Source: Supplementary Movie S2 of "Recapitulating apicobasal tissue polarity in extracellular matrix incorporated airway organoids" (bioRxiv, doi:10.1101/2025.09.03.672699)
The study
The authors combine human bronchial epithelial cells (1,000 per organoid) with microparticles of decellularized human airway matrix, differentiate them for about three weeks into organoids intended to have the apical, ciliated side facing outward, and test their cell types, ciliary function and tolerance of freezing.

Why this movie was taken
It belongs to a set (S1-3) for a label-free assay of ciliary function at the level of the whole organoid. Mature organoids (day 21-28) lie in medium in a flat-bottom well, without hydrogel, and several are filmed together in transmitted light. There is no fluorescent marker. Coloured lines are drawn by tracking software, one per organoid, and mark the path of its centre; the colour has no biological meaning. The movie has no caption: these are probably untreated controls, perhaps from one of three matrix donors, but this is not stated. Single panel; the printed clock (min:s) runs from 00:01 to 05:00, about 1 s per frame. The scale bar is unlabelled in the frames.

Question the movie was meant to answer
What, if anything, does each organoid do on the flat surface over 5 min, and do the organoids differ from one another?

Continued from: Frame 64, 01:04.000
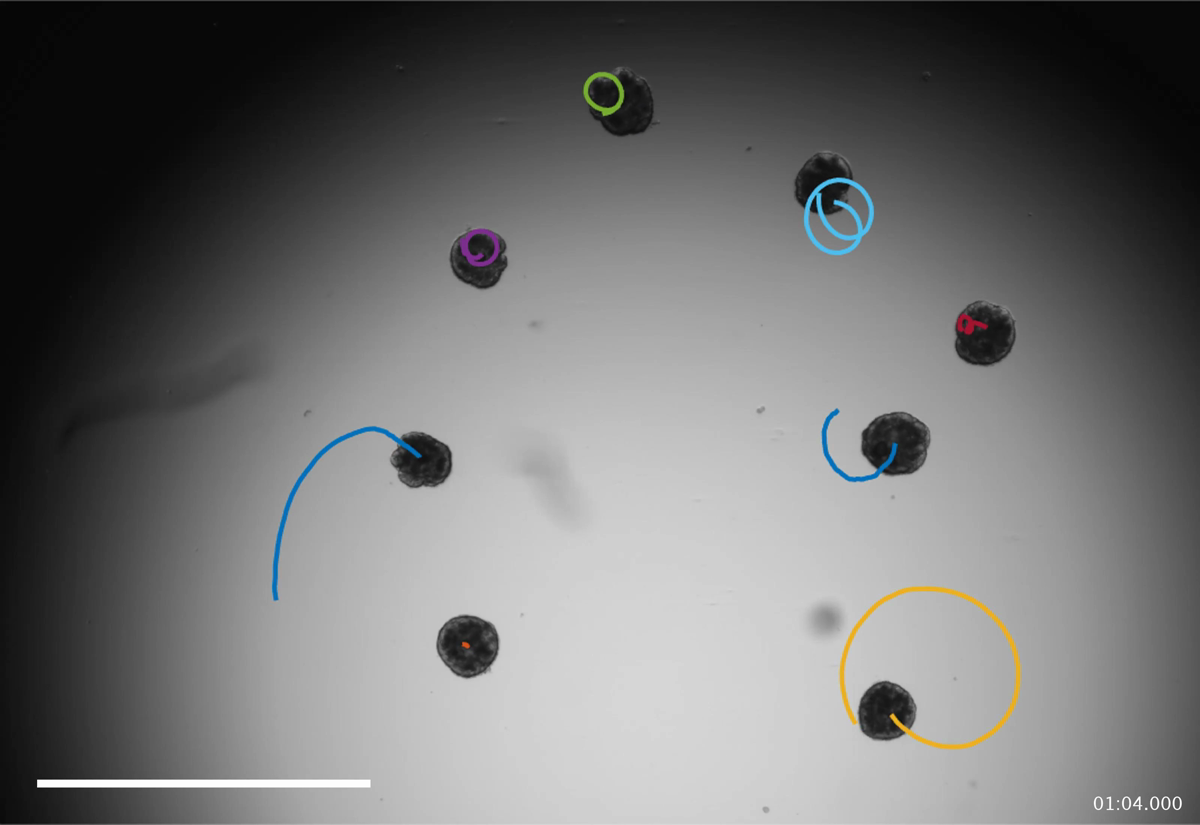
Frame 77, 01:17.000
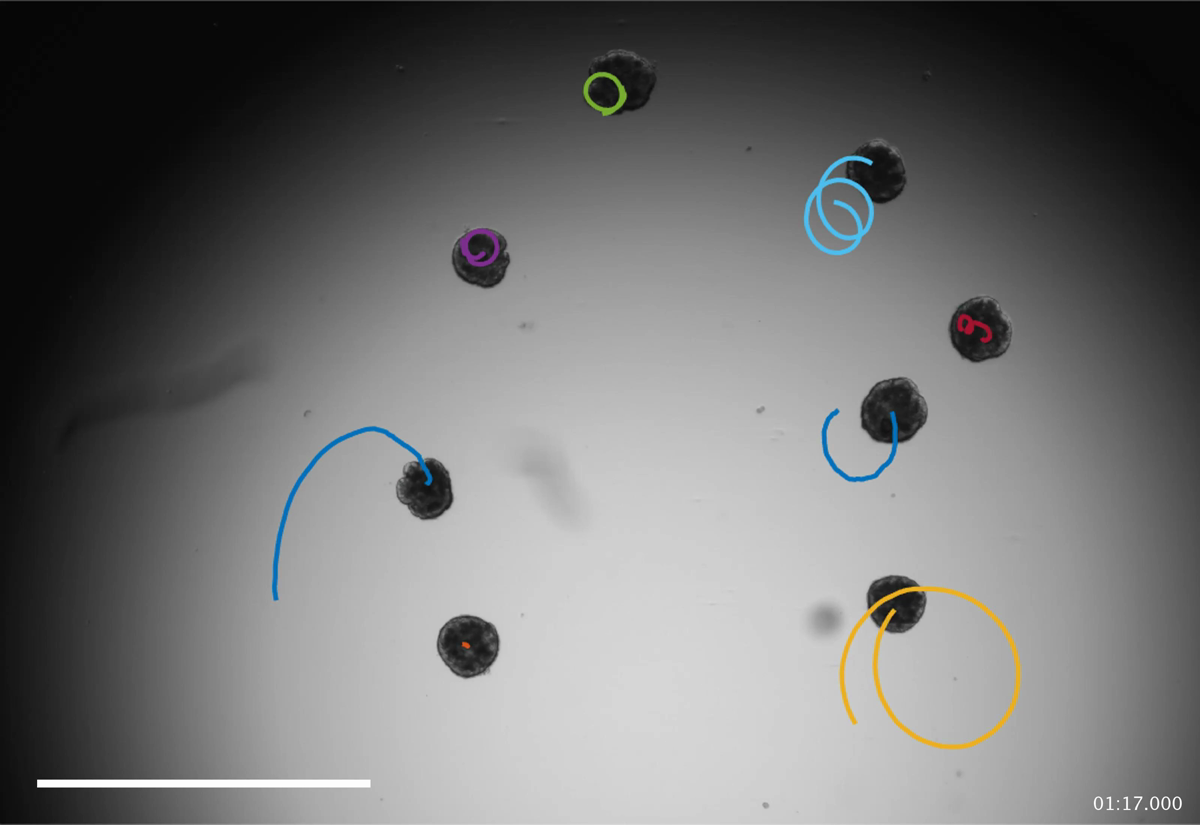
Ciliary drive now diverges over time: three organoids keep strong or repeatable output while two have lost most of their travel in different ways. The fastest covers nearly two diameters in 13 s and begins a second lap about half a diameter inside the first, so its circling centre has shifted without loss of thrust. One counterclockwise organoid retraces its ring, and the tight clockwise turner starts a third loop displaced from the others at sustained speed.

The formerly straight organoid slows in the second half of the interval to under a third of its best pace, while its notch swings clockwise about twice as fast as before and its path hooks. Turning therefore strengthens as net push fades, which suggests thrust redirected into torque, for example by a roll, rather than cilia stopping. The cleft-bearing rotator has lost both: it stays nearly stalled, its notch on the same side. Because the fastest keeps its pace in the same medium, a local cause is likely: adhesion, a changed contact patch or weaker beating.

The clockwise spinner begins another tight clockwise hook beside its old ring. The nearly motionless organoid does not visibly travel.

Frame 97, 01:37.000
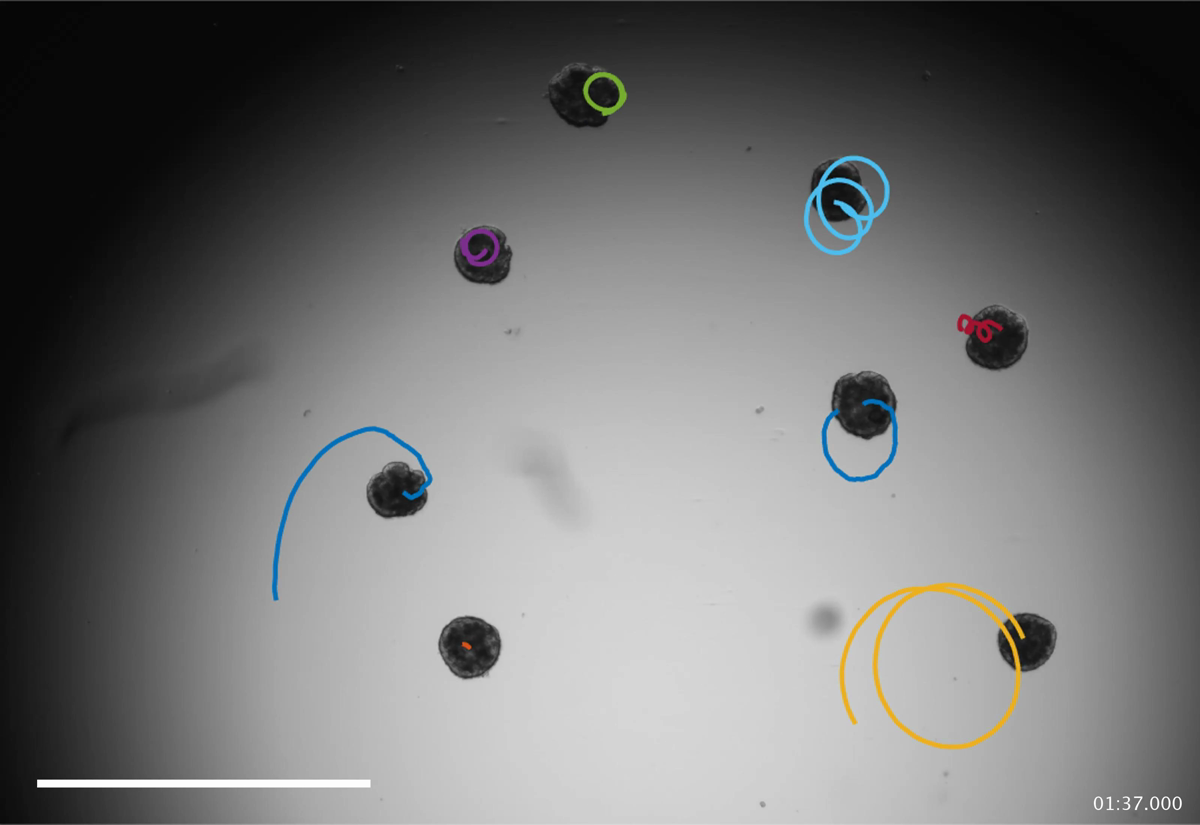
Neither of the two organoids that lost their travel has recovered. The formerly straight one keeps to its slow pace, covering about half a diameter in 20 s, while its body turns clockwise by about a quarter-turn. Its cilia therefore still deliver torque, and only its net push stays low, which favours a persisting imbalance of thrust or floor contact over loss of beating. The cleft-bearing rotator still barely moves or turns.

Elsewhere, body-fixed thrust and torque persist. The fastest holds its speed, covering over two and a half diameters, and its second lap crosses the first at the top of the circle and runs just outside it beyond, so its circling centre is drifting. One counterclockwise organoid retraces its ring about half as fast again as before, its turning quickening with its travel, so its whole drive has risen. The other slows by about a third as it approaches closure of its first loop. The clockwise spinner completes another tiny loop beside the old one and drifts onward: slow net push added to rapid spin. The tight clockwise turner rounds its third loop. The nearly motionless organoid has by now turned about 37° clockwise in all, without leaving its place.

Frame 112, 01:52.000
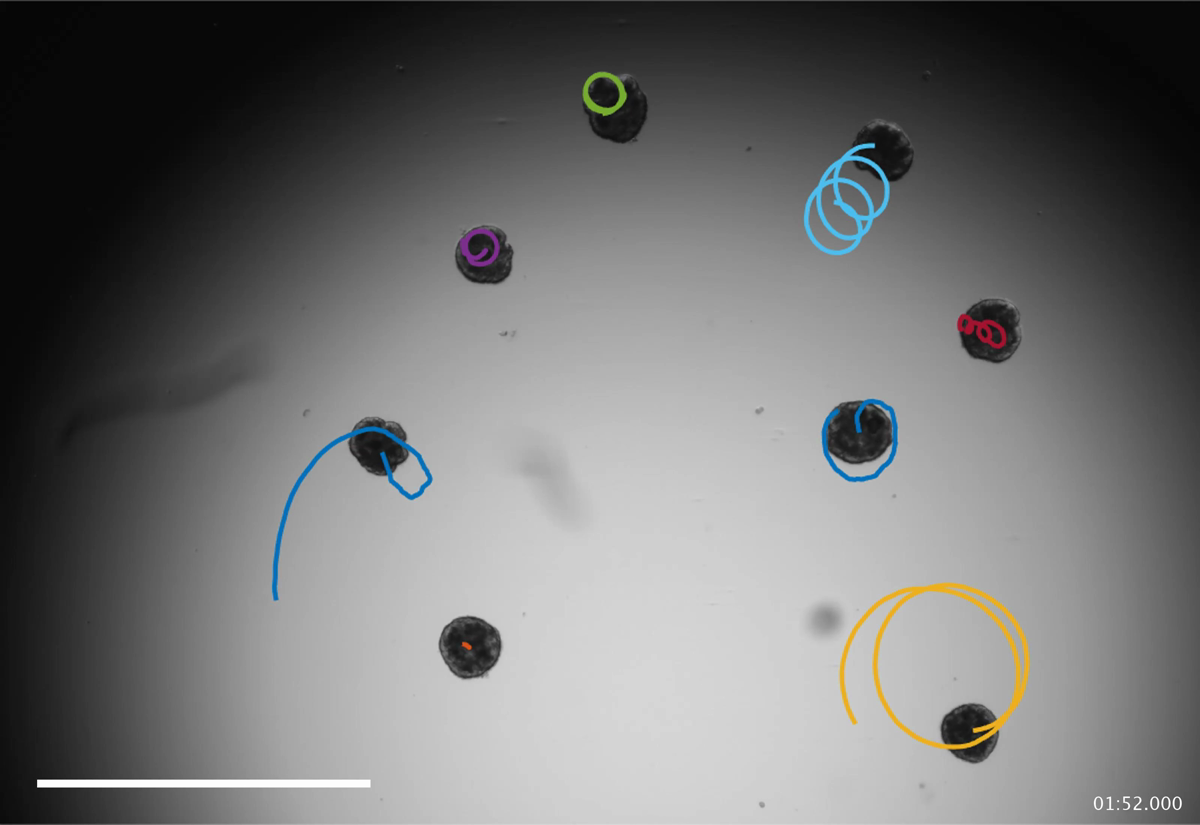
The organoids' ciliary drive keeps its handedness, but the balance of push and torque keeps shifting. The formerly straight organoid now recovers: it covers about three-quarters of its diameter in 15 s, roughly twice its recent speed and still accelerating at the end, while its path straightens and bears only slightly clockwise. Push has returned relative to turning, which favours a passing hold or imbalance of thrust over lasting loss of beating.

The slower counterclockwise traveller did not close its first loop, as I had expected. It cuts well inside its starting arc at about its usual pace, so thrust has held while effective torque has probably risen, perhaps through tilt.

The fastest covers about two diameters at unchanged speed, crossing back inside its first circle. The tight clockwise turner's newest arc lies beyond its earlier loops, continuing a drift in one overall direction. The other counterclockwise organoid still follows its ring, and the spinner closes another tiny loop. The cleft-bearing rotator stays nearly stalled; the nearly motionless organoid does not visibly move.

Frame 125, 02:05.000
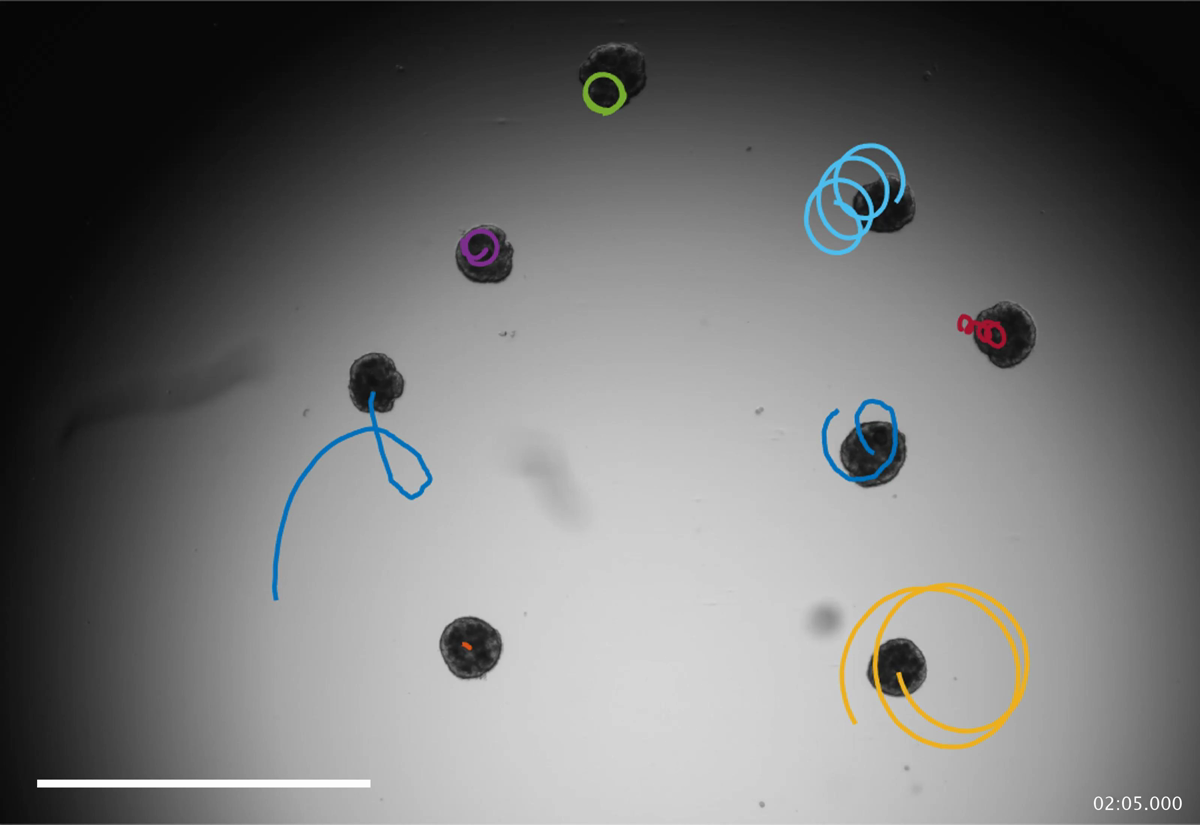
The formerly straight organoid's ciliary drive briefly regains its early strength: around 01:56 it moves at about six diameters per min, as fast as at its early best, on a nearly straight path. By the end of the interval it has already eased to a little over half of that. Lasting damage or exhaustion of its cilia is therefore unlikely to explain the slow phase; a passing hold on the floor or a temporary misalignment of thrust fits better.

Two others keep their speed but turn more tightly. The fastest covers about 1.7 diameters inside both earlier laps, and the slower counterclockwise traveller continues its inward curl, on roughly half the radius of its first loop. Torque has probably risen relative to thrust in both, perhaps because a different ciliated patch now faces the floor.

The other counterclockwise organoid rounds about a third of its ring, the tight clockwise turner continues its displaced loop, and the spinner drifts another quarter-diameter. The cleft-bearing rotator remains stalled and the nearly motionless organoid unchanged, so neighbours' recovery is not shared.

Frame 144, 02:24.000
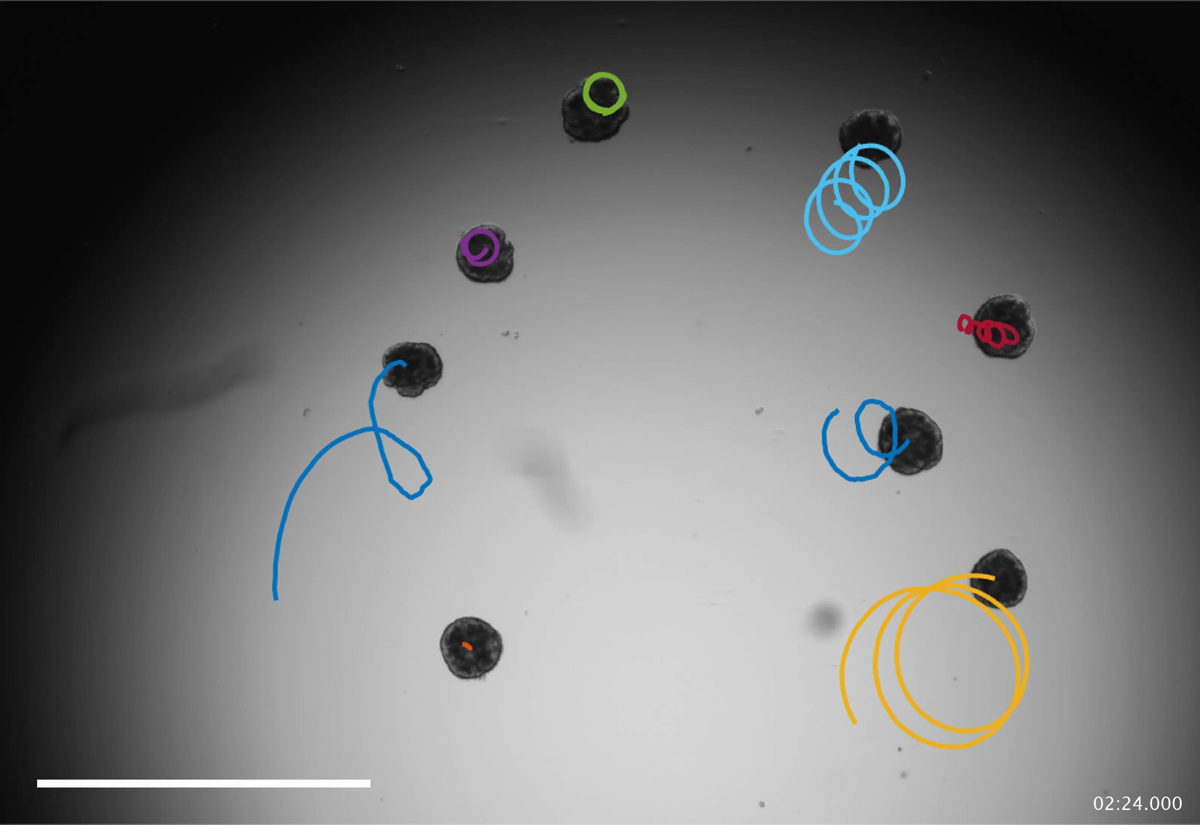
Push and torque remain steady in some organoids but not in others. The formerly straight organoid covers only about 0.8 of its diameter in 19 s, slowing throughout to about a third of its best pace while its heading and notch swing clockwise from upward to rightward. This second fading of travel while turning persists makes intermittent floor contact or shifting thrust direction more likely than a single passing hold, though fluctuating beating is not excluded.

The slower counterclockwise traveller stops curling inward, crosses its old path and leaves on a wider arc, so its tighter torque was temporary. The fastest covers over two and a half diameters and emerges above its earlier circles, so its circling centre keeps drifting. The ring-following organoid rounds about half its ring, quicker than its 52 s first lap implied. The tight turner starts another displaced loop, and the spinner adds a small hook. The cleft-bearing rotator stays stalled; the nearly motionless organoid is unchanged.

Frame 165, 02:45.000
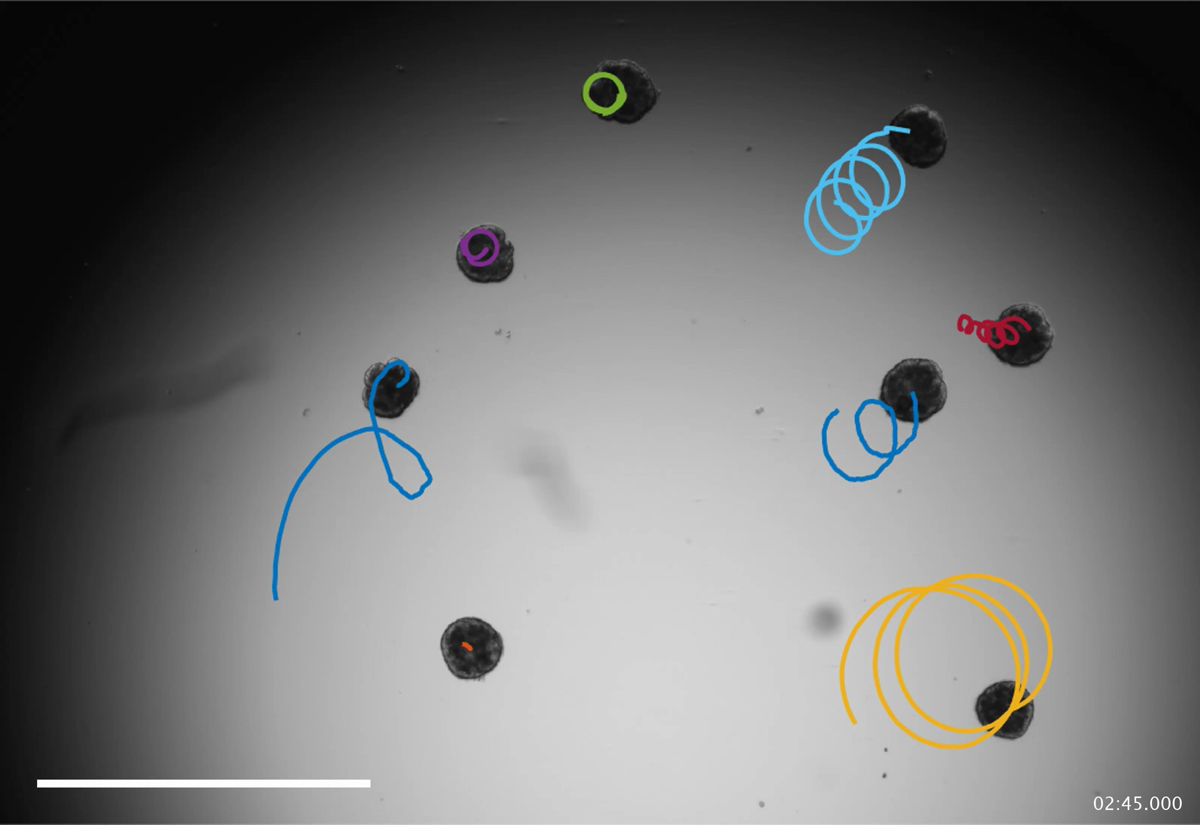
The tight clockwise turner's ciliary drive now falters for the first time. It advances less than one diameter in 21 s, about half its usual travel: it nearly halts for several seconds around 02:35, its body also almost ceasing to turn, then moves off again, leaving a kink instead of completing the displaced loop I thought it had begun. Its new heading is still clockwise of the old one. Push and torque stop together, which fits a passing hold on the floor, though a roll or fluctuating beating remains possible.

The formerly straight organoid moves only about two-thirds of a diameter, yet its body and heading swing clockwise through more than a third of a turn, so torque there outlasts net push.

The fastest keeps its speed, covering nearly three diameters, so no change in the shared medium explains these losses. The ring-follower rounds only about a third of its ring, slowing through the interval, so its recent quickening was temporary. The slower counterclockwise traveller advances at its usual pace, and the spinner drifts on. The cleft-bearing rotator and the nearly motionless organoid stay put.

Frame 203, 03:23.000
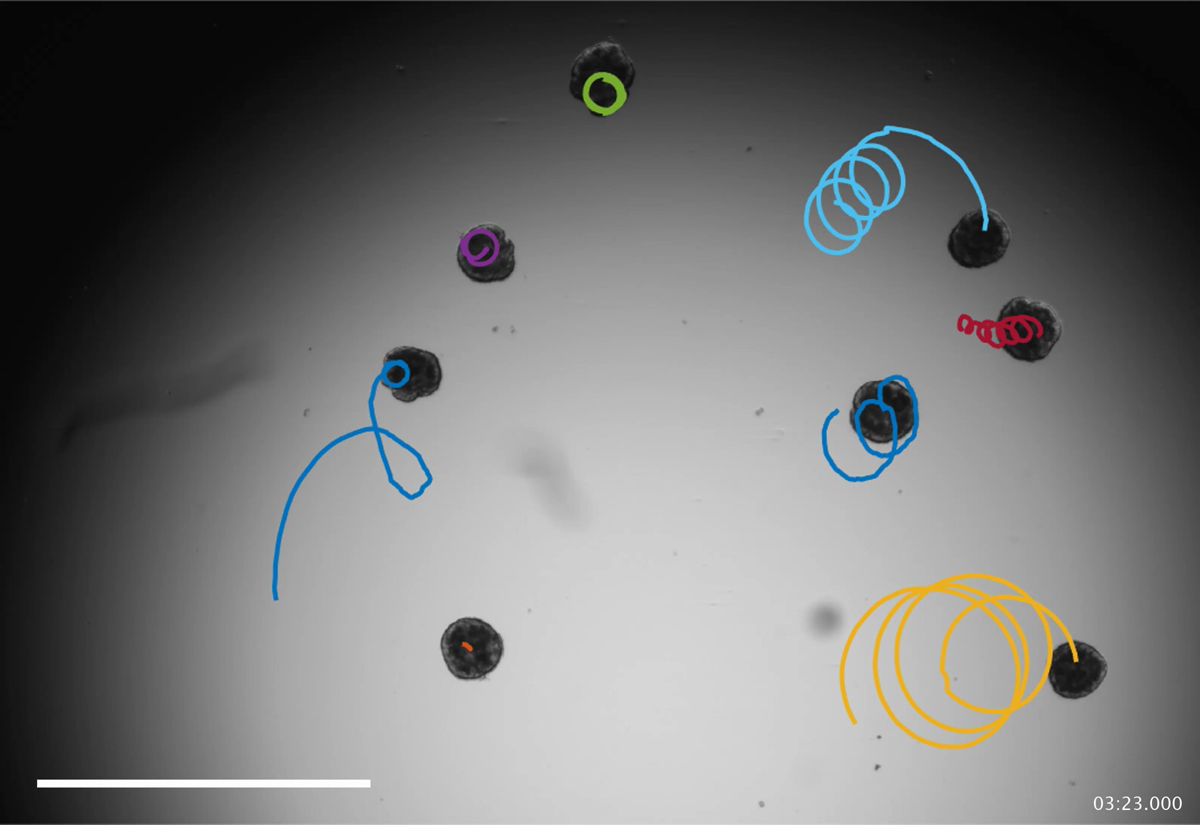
The balance of ciliary push and torque shifts in several organoids, though none reverses its turning sense. The tight clockwise turner moves off on a wide arc: it covers roughly two diameters at about two-thirds of its usual pace, but its heading swings only about a quarter-turn in a time that once gave a whole loop. Effective torque has therefore fallen much more than thrust, probably because the body rolled and different ciliated patches now face the floor.

The formerly straight organoid does the reverse, circling clockwise on a ring about half its diameter across: it turns at over 6° per s, more than twice its early rate, while travelling at about a third of its best pace. Even the fastest slows slightly and jogs early on, as its body passes over a small fixed speck on the floor, then regains its pace on a smaller loop, consistent with a brief snag.

The ring-follower loses both travel and turning, advancing only about a quarter of its ring, while the slower counterclockwise traveller curls tightly again at a slightly slower pace. The spinner drifts on at its usual turning rate; the cleft-bearing rotator and the nearly motionless organoid stay put.

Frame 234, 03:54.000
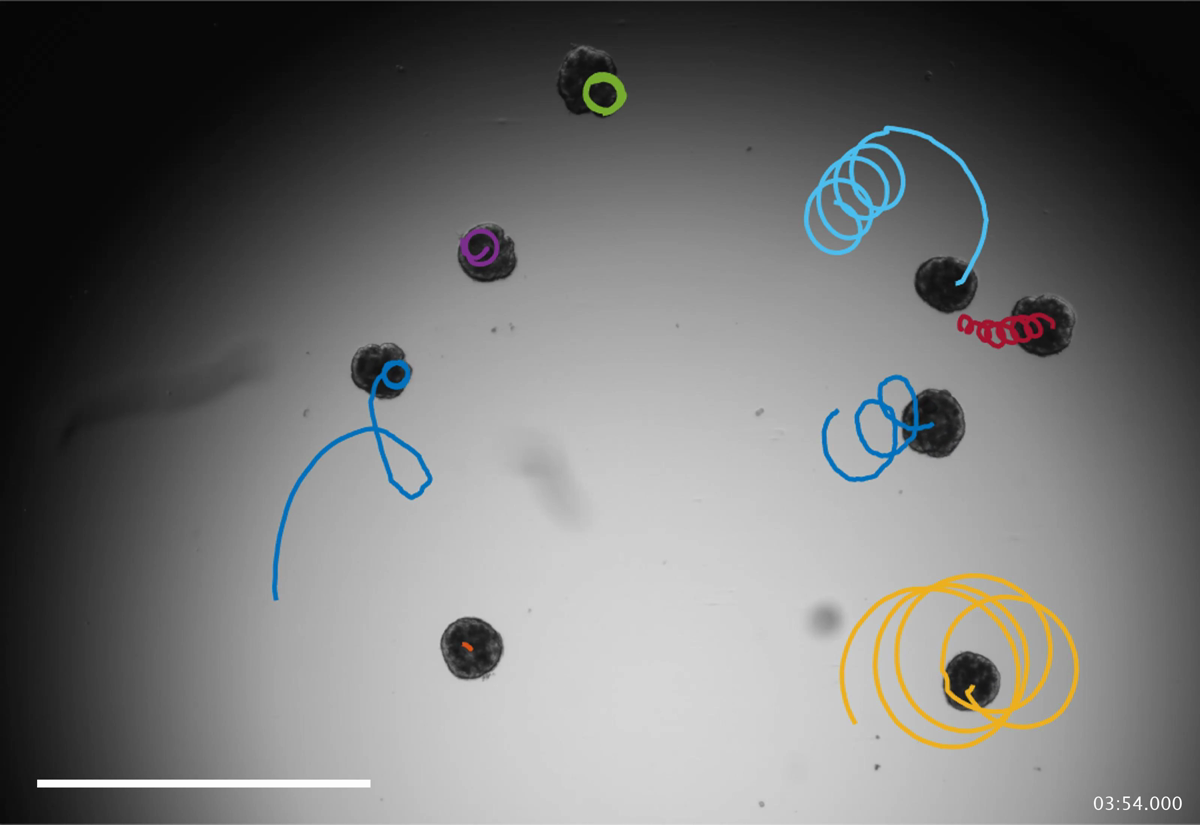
The fastest organoid's ciliary propulsion is now interrupted. It covers over two and a half diameters at nearly its usual pace, then almost stops at about 03:44, its path ending in a small hook. Once held, its body begins to turn slowly counterclockwise, by about 20° in 8 s, against the sense it has kept so far. It is therefore not rigidly glued down, and its net torque has reversed. It has stopped over the same small fixed speck it crossed when it jogged a lap earlier, so a local snag or sticky spot is more likely than abruptly failing cilia.

The tight clockwise turner also loses its push: after about 15 s it nearly stops, its path just bending clockwise. No contact with the nearby spinner is visible. The ring-follower creeps round only a small part of its ring. A shared decline, such as cooling, is hard to reconcile with the spinner, which still turns at about 10° per s as at the start, or with the formerly straight organoid, which traces a steady half-turn on its small ring.

The slower counterclockwise traveller pauses for a few seconds, then leaves its curl on a straighter course, so its tightening was again temporary. The cleft-bearing rotator and the nearly motionless organoid stay put.

